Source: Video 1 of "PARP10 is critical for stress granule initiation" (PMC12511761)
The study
The authors ask which human ADP-ribosyltransferases (PARPs), enzymes that attach ADP-ribose to proteins, take part in the biology of stress granules. These are cytoplasmic condensates of RNA and proteins that form when cells are stressed. They combine knockdowns, hydrolase expression, biochemistry and live imaging in cultured human cells.

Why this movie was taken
Fixed-cell images give only a static view, so living cells were followed over time. The cells are U2OS with the stress granule core protein G3BP1 tagged with GFP at its endogenous locus. Left panel, labelled WT: parental line. Right panel, labelled shPARP10: the same line stably expressing a short hairpin RNA against PARP10. Both received 0.2 mM sodium arsenite and were imaged in the same session. Grey shows GFP-G3BP1; the authors scored granules as visible condensates in this channel. Widefield DeltaVision microscope, 40x oil objective, 37 °C, one image every 5 min. The printed clock appears to be h:min:s and runs from 00:00:00 to 01:15:00 in the usable frames. No scale bar is visible.

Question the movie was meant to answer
How does the distribution of G3BP1 behave over time under arsenite in each line, and do the two lines differ?

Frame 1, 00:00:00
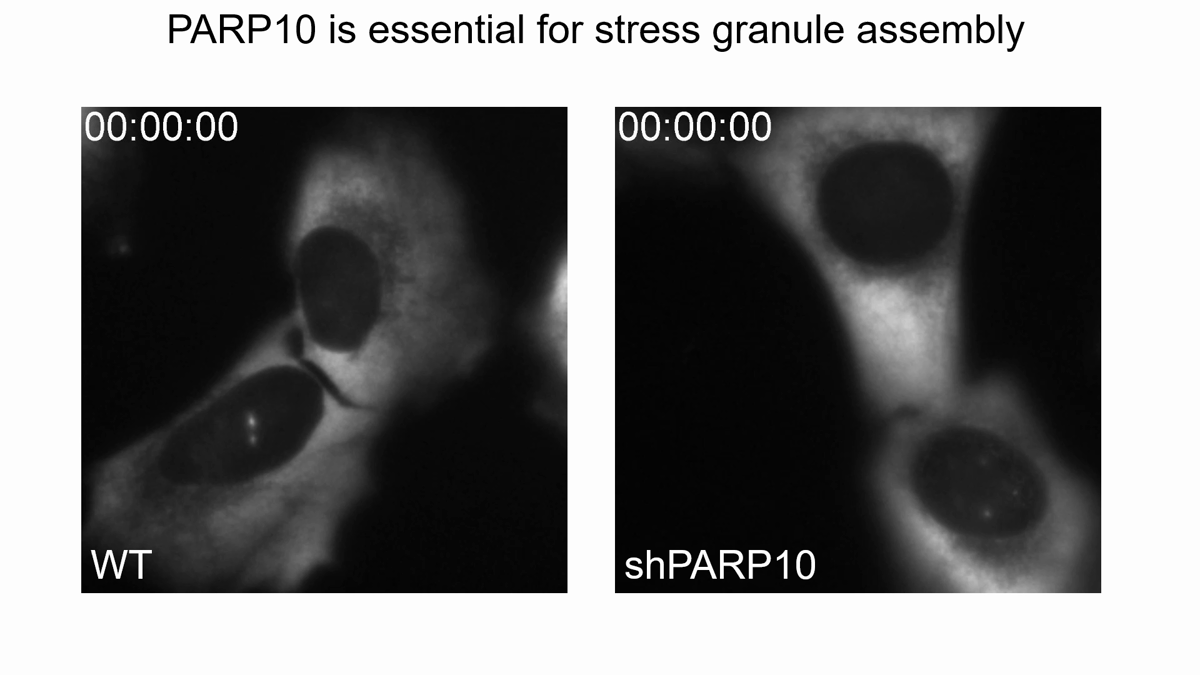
G3BP1 is still dispersed through the cytoplasm in both lines, the state expected while most mRNA is being translated. GFP-G3BP1 fills the cytoplasm smoothly and is largely excluded from the nuclei, with no cytoplasmic condensates visible. The brighter region beside the upper shPARP10 nucleus is probably thicker cytoplasm, since widefield light sums through depth. One nucleus in each line has a few tiny bright foci. They lie within the nuclear outline and precede any visible cytoplasmic response, so I would not count them as stress granules; their identity is unknown.

From other work, arsenite causes oxidative stress and activates the kinase HRI, which phosphorylates eIF2α and blocks translation initiation. Ribosomes run off, and the exposed mRNA binds G3BP1 dimers. Above a threshold, this multivalent RNA-protein network condenses into granules.

PARP10 adds single ADP-ribose units to proteins, and the experiment asks whether lowering it changes this condensation. It could act on the G3BP1 network itself or upstream, on the translation block, and GFP-G3BP1 alone cannot separate these. Because both lines begin diffuse, a later difference would reflect their response to arsenite rather than pre-existing granules, though with only about two cells per line and one hairpin shown. The printed title is the authors' conclusion, not something this frame shows.

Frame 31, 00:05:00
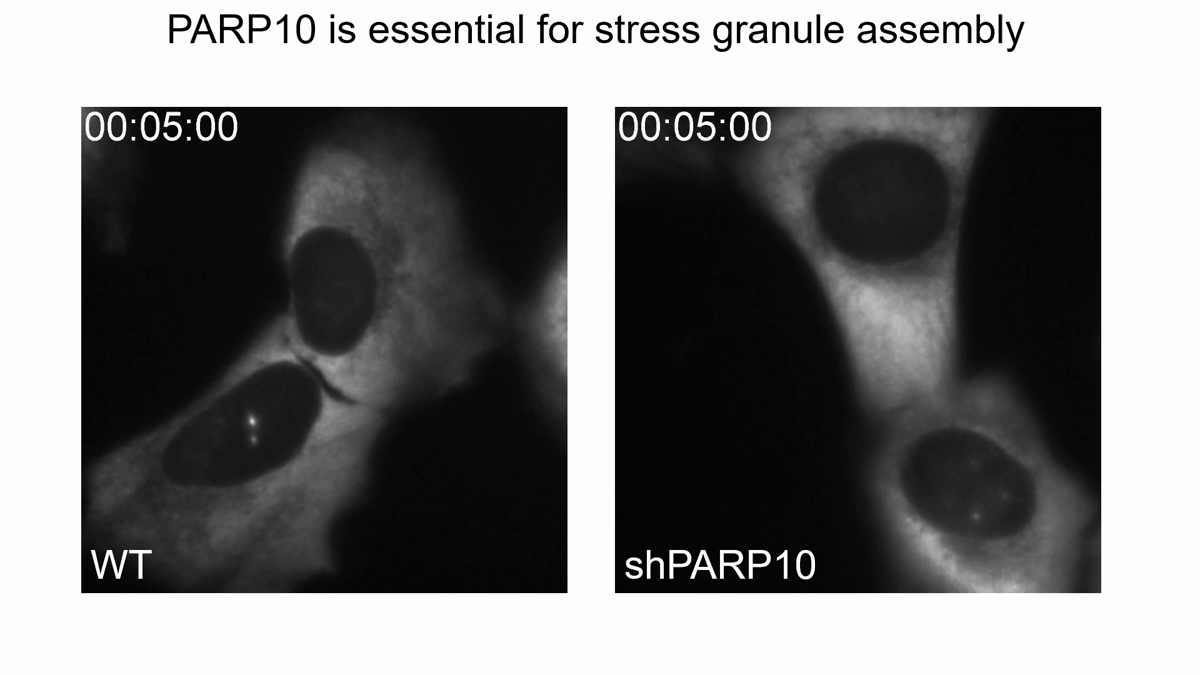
G3BP1 has not condensed in either line by 5 min. GFP-G3BP1 still fills the cytoplasm, with no discrete cytoplasmic granules in WT or shPARP10 cells. The shPARP10 cytoplasm looks slightly more textured, but it shows no separate round foci, and a small focus change could sharpen it this way, so I would not call it early assembly.

A lag is expected from other work: arsenite must enter the cell and activate HRI, and eIF2α phosphorylation must then build up while ribosomes finish and leave their mRNAs (PMC5344523, PMC2848580). Both lines are probably still below the concentration of exposed mRNA that G3BP1 needs to condense, though this reporter cannot show whether translation has begun to fall. Their shared diffuse state therefore says nothing yet about PARP10.

The nuclear foci keep roughly the same arrangement within their nuclei, so the structures themselves predate the response. The brighter focus of the WT pair is already about 1.5 times as intense as at 0 min, while the shPARP10 foci have barely changed. A slight focus shift could do this, but their G3BP1 content may not be fixed.

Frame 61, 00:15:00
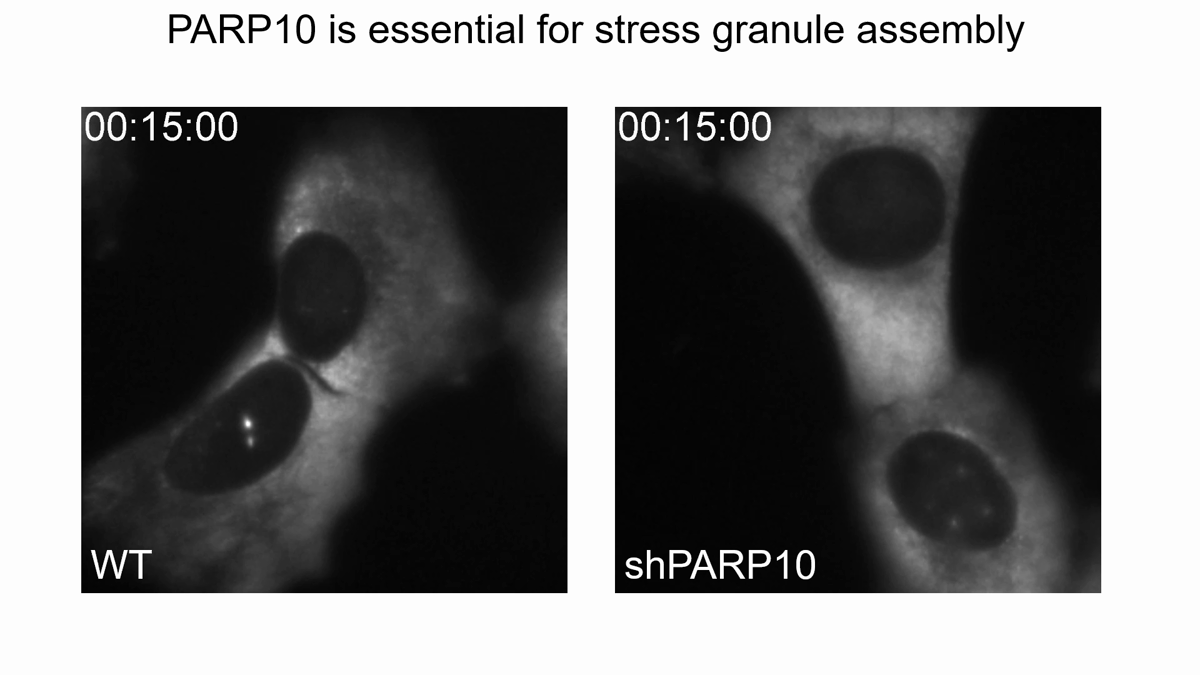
G3BP1 may be starting to condense in WT by 15 min: the upper cell's cytoplasm has turned grainier, with a tiny bright spot at the nuclear edge and fine speckling nearby that were not evident at 5 or 10 min. Most GFP-G3BP1 is still dispersed, so any assembly is only at its first step. Probably enough mRNA has now shed its ribosomes to seed small G3BP1-RNA clusters, which would need to grow or fuse to become clear granules.

The shPARP10 cells are not plainly different. The upper cell stays diffuse, but the lower one has a few faint specks close to its nucleus. These could be small clusters, or perinuclear texture sharpened by a slight focus shift, a caution that applies to WT too. If they are clusters, the knockdown has not abolished nucleation in this cell; persistence and growth will decide. The nuclear foci keep their places, apart from both cytoplasmic changes, but not their strength: the WT pair continues to brighten, while those in the lower shPARP10 cell remain faint. The upper WT nucleus also shows one or two very faint specks.

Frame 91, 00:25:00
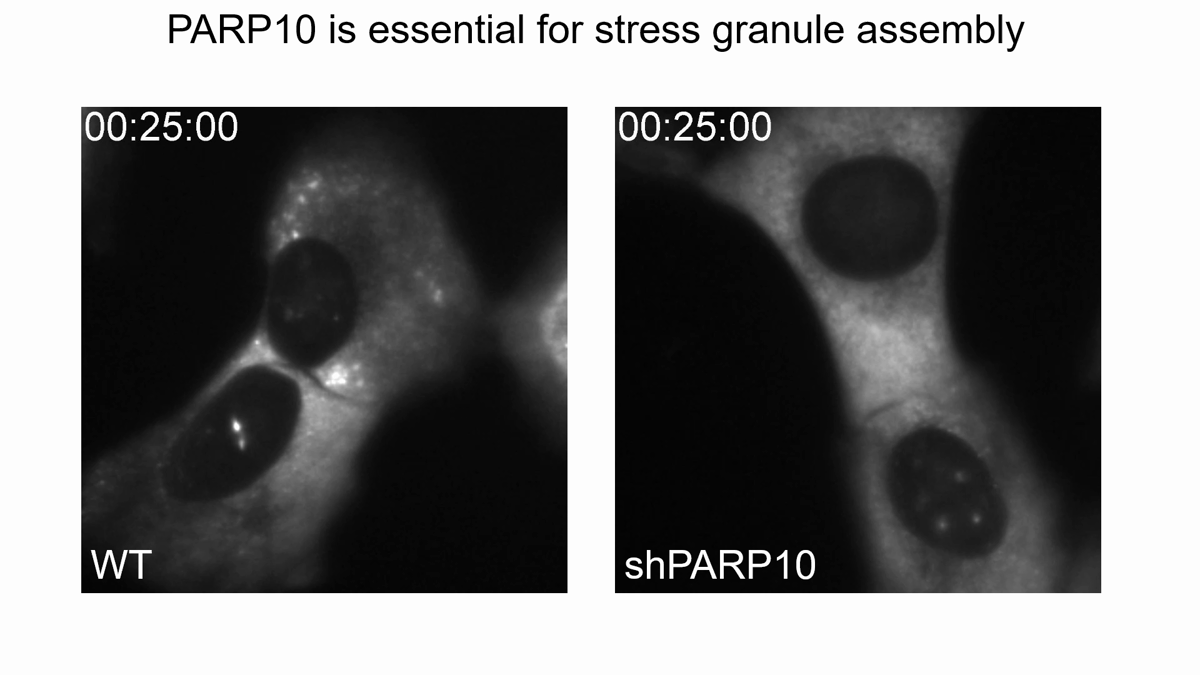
G3BP1 is now condensing in the upper WT cell. The graininess seen at 15 min sharpened by 20 min and has become discrete cytoplasmic granules by 25 min. They lie in separate groups: beside the nucleus, toward the far edge and next to the boundary with the lower cell. Assembly at several sites suggests exposed mRNA has passed the condensation threshold across much of this cytoplasm, although much GFP-G3BP1 remains dispersed. The lower WT cell is still mostly diffuse, with only faint specks toward its edge, so timing varies even between parental neighbours.

The upper shPARP10 cell remains diffuse. The lower one is smooth again at 20 min, so its perinuclear specks at 15 min were probably texture or transient clusters. By 25 min, however, a faint fine graininess appears between its nucleus and the upper cell. It is too weak to call granules, but may be the first step of assembly. Its nuclear foci have brightened since 15 min and are clearly resolved, so gross defocus is not hiding well-formed granules.

The upper WT cell is clearly ahead, but one responding WT cell cannot separate a PARP10 effect from cell-to-cell variation, nor a delay from a block: the two lower cells look about equally early.

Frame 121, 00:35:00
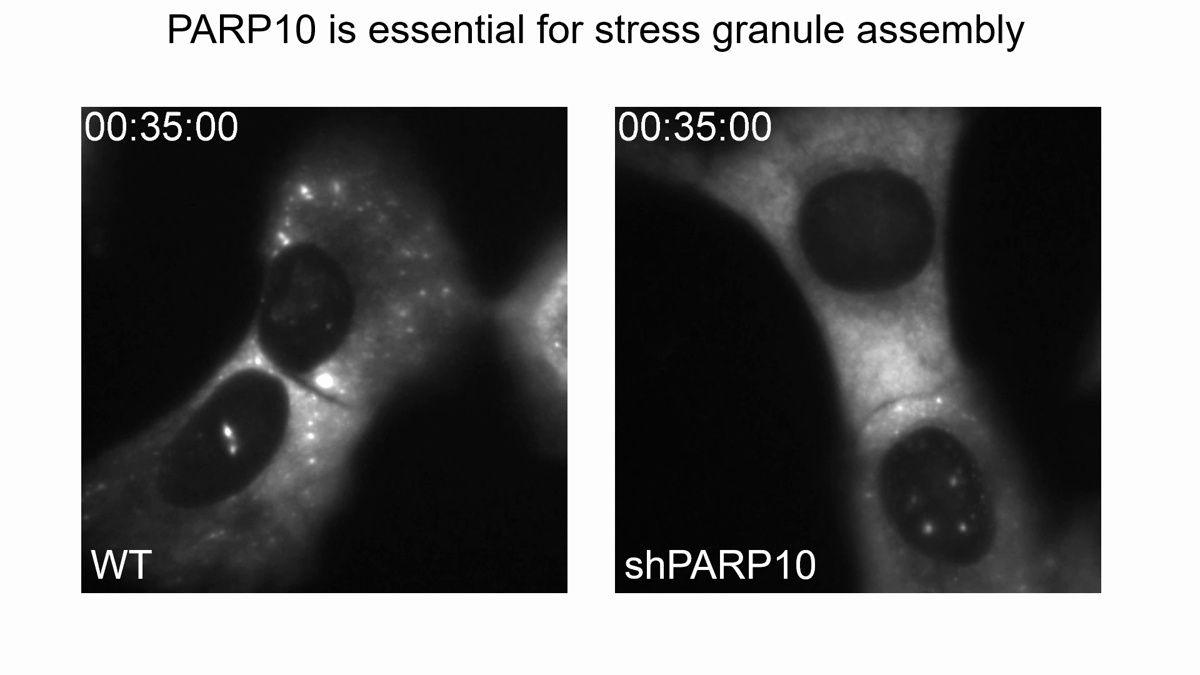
G3BP1 condensation is maturing in the upper WT cell and has spread to other cells, including one with the PARP10 hairpin. In the upper WT cell, the fine granules that multiplied by 30 min are more separated and rounder by 35 min, and the cluster beside the cell boundary became one bright body by 30 min and has grown since. Fusion of liquid-like granules is the likely cause, though 5-min sampling misses individual mergers and growth by recruitment could contribute. The lower WT cell follows, speckled at 30 min and with distinct granules at 35 min.

The lower shPARP10 cell's faint graininess becomes fine clusters between its nucleus and the upper cell by 30 min, then a few discrete foci by 35 min. Its onset resembles that of the lower WT cell, although its granules are fewer and fainter, which weakens any simple divergence between the lines. The upper shPARP10 cell remains diffuse. Reduced PARP10 therefore does not abolish assembly here; residual PARP10 after knockdown could permit it.

G3BP1 also gathers inside the lower shPARP10 nucleus: its brightest focus doubles in intensity from 25 to 35 min without narrowing, which refocusing would not explain. The nuclear foci were there before the response but evidently grow with it. A third WT cell at the field edge holds one compact focus at 30 and 35 min, close to its nucleus or inside it.

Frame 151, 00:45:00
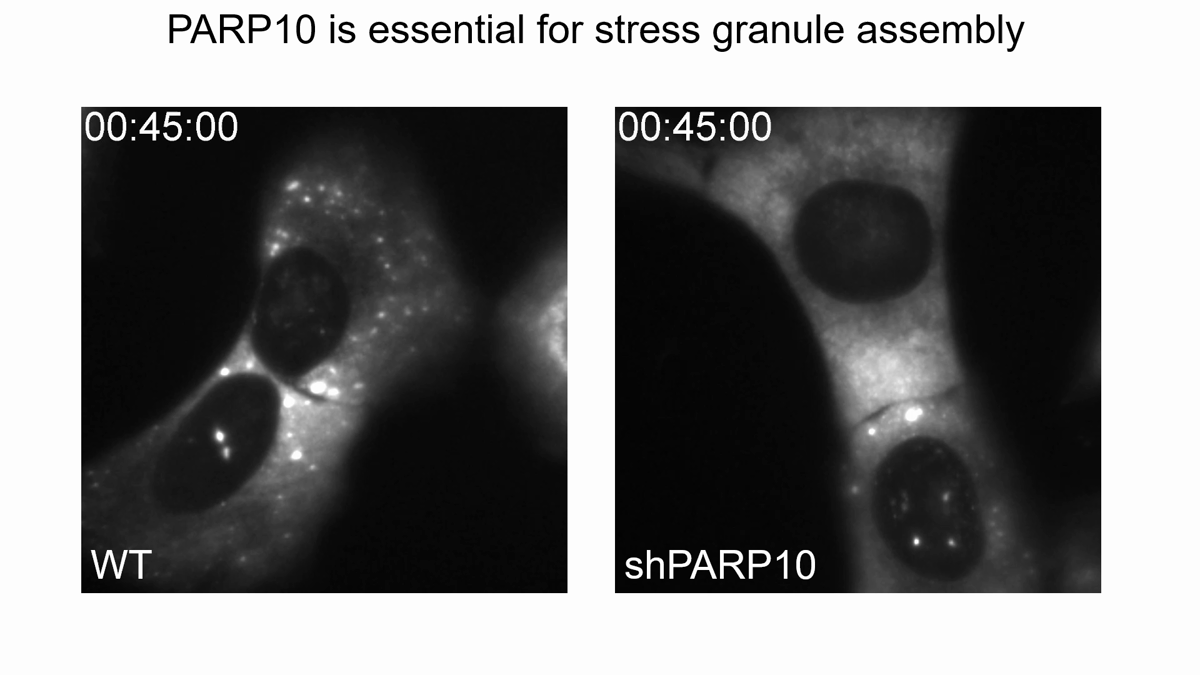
G3BP1 granules are now coarsening in every cell that has begun to respond, including the lower shPARP10 cell. In the lower WT cell, several small granules beside the nucleus at 40 min give way by 45 min to fewer, larger ones, including bright bodies near the cell boundary. Fusion probably contributes, helped in other work by microtubules, without which arsenite granules stay small and scattered (PMC3216988), but granules leaving focus could also lower the count. The upper WT cell keeps many small dispersed granules. Its large body at the boundary persists, and a hazy cluster beside it at 40 min has become a second, adjacent granule by 45 min, so new bodies are forming next to the old one.

In the lower shPARP10 cell, clustered foci at 40 min become a few compact, bright granules by 45 min, so growth as well as nucleation can proceed in this cell despite the hairpin. Its brightest nuclear focus has strengthened sharply over the same interval. Its upper neighbour's cytoplasm remains diffuse, although a few faint specks appear over its nucleus from 40 min. The remaining contrast is between cells with and without cytoplasmic granules, possibly reflecting uneven knockdown or stress signalling, neither of which is measured here.

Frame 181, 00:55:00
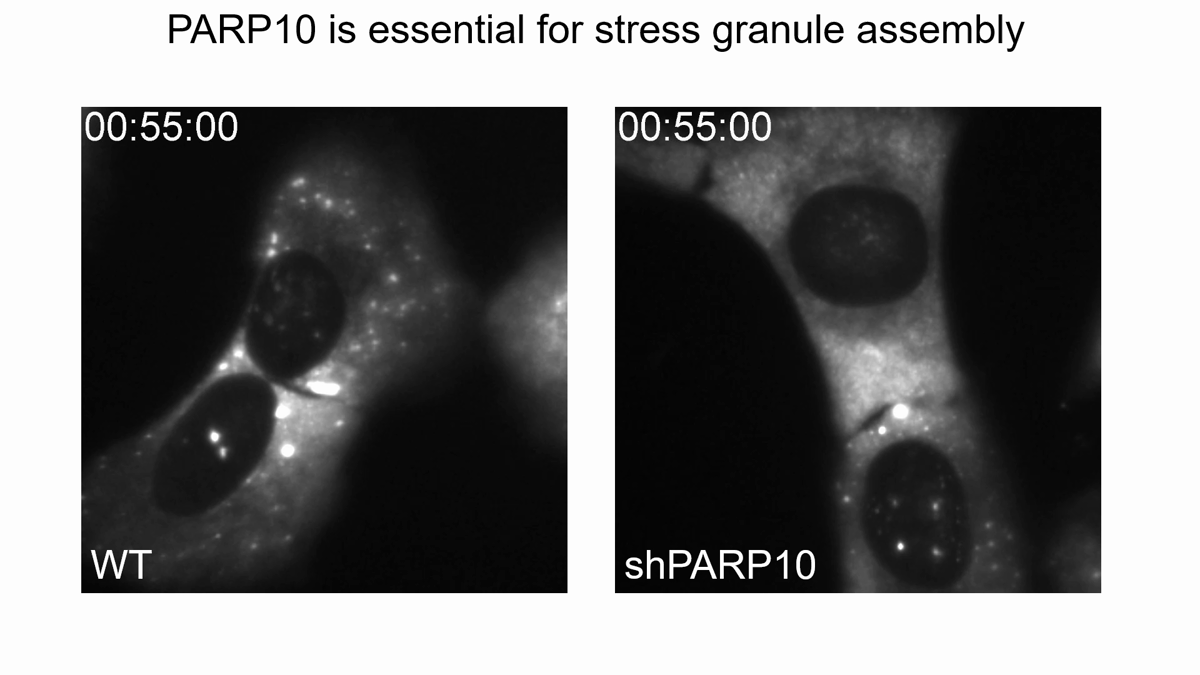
G3BP1 granules are behaving like liquid bodies, coalescing and rounding up in the lower shPARP10 cell and merging in WT. In the lower shPARP10 cell, the lobed body at 45 min has only a small projection by 50 min and is a smooth, round granule by 55 min, as expected when surface tension reshapes recently fused droplets. Fainter small granules also become more distinct along this cell's far side, so its response is still spreading despite the hairpin. A third shPARP10 cell, entering the field beside it, shows one compact bright body, probably a granule.

In WT, the adjacent bodies at the boundary become one compact oval by 50 min, then a mass about 2.6 times as long as wide by 55 min. A late arrival joining at one end, or crowding against the cell edge, could keep it from rounding. The lower WT cell now has two compact, round granules beside its nucleus, while the upper keeps many small ones, perhaps too far apart to meet.

The upper shPARP10 cytoplasm is slightly more textured but has no clear granules. The specks over its nucleus, first faint at 40 min, are now more numerous and brighter; a focus change could contribute to both. Its non-response in the cytoplasm now exceeds the lag seen in the other three main cells, but a longer delay remains possible.

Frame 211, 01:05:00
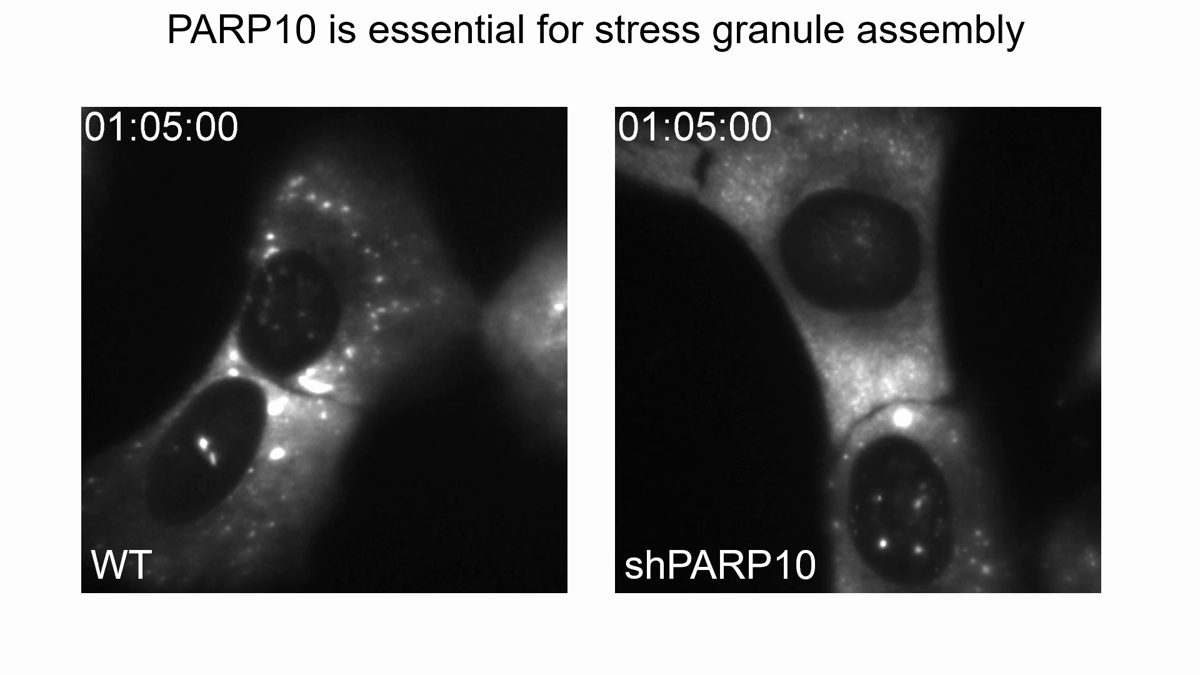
G3BP1 now appears to be starting to condense in the upper shPARP10 cell, about 45 min after the first WT cell reached a similarly grainy state. Fine specks appear on one side of its nucleus by 60 min, then become more numerous on several sides by 65 min. The nuclear specks do not sharpen further over that last step, so focus alone is an unlikely explanation. Most GFP-G3BP1 is still dispersed, so this cell, whose cytoplasm I called diffuse at 45 min, looks delayed rather than blocked. Weaker translation arrest or a less cohesive G3BP1 network could each slow onset; in other work, slowing ribosome run-off is enough to hinder arsenite granules (PMC2848580).

In the lower shPARP10 cell, the small granule beside the large one is gone by 60 min and the large one covers about half as much area again. Fusion fits, but the lost granule was too small to supply all of that growth, so recruitment, other mergers or blur probably add to it.

The responding WT cells keep their granules, with many small ones still separate in the upper cell. The third WT cell holds a large bright body by 60 and 65 min, and the third shPARP10 cell also shows compact bodies. Both are only partly in view and moving into the field, so their onset cannot be timed.

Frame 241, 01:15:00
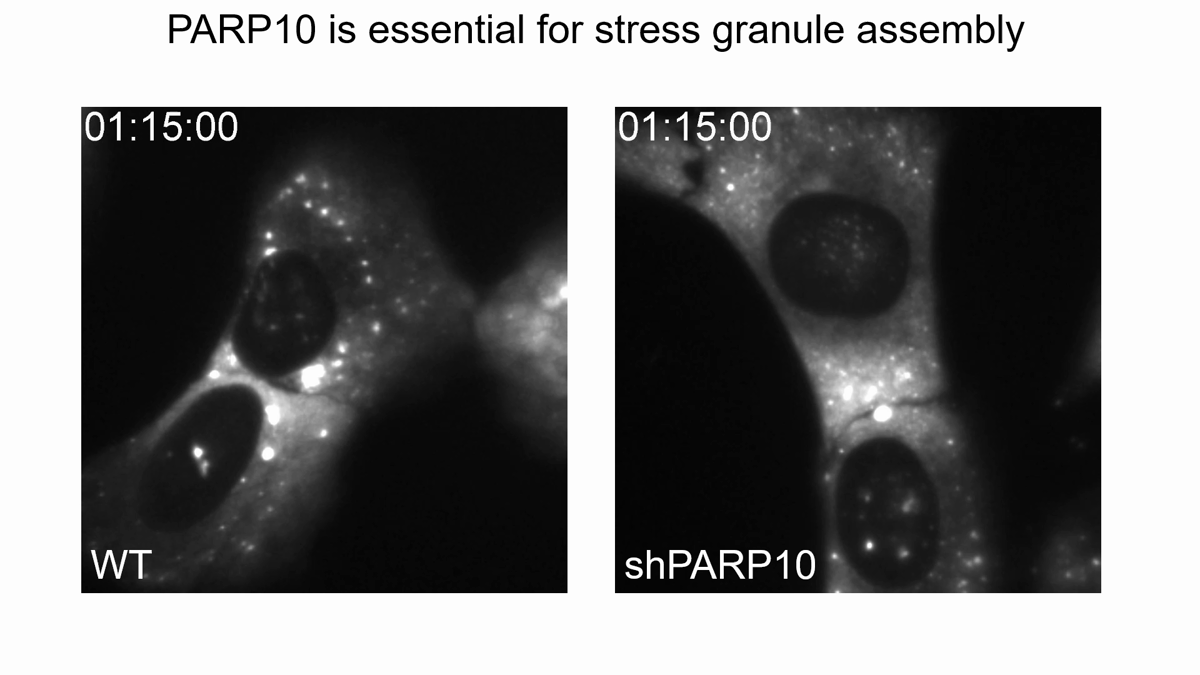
G3BP1 has now clearly condensed in the upper shPARP10 cell, confirming delay rather than block. Its fine specks become discrete granules on opposite sides of the nucleus by 70 min. By 75 min they include one compact, round granule and several larger bodies near the cell boundary, probably built by recruitment and fusion. Its nuclear specks sharpen between 70 and 75 min, so focus may exaggerate the last step, but the new large bodies cannot be explained that way. Much GFP-G3BP1 remains dispersed, as in an early response.

In WT, the elongated boundary mass is almost round at 70 min, so it was not permanently confined, but it is lobed again at 75 min. Either a further granule has joined it, or it was several closely packed bodies seen from changing angles. The upper cell's small granules look fewer, through merging or loss from focus. The third WT cell keeps its bright body, and the third shPARP10 cell shows several distinct granules.

Both main shPARP10 cells therefore assemble granules, with signs of the same in their partly visible neighbour. This movie fits slower or weaker condensation after knockdown, but with so few cells and possible residual PARP10, it cannot establish or exclude that PARP10 is essential.

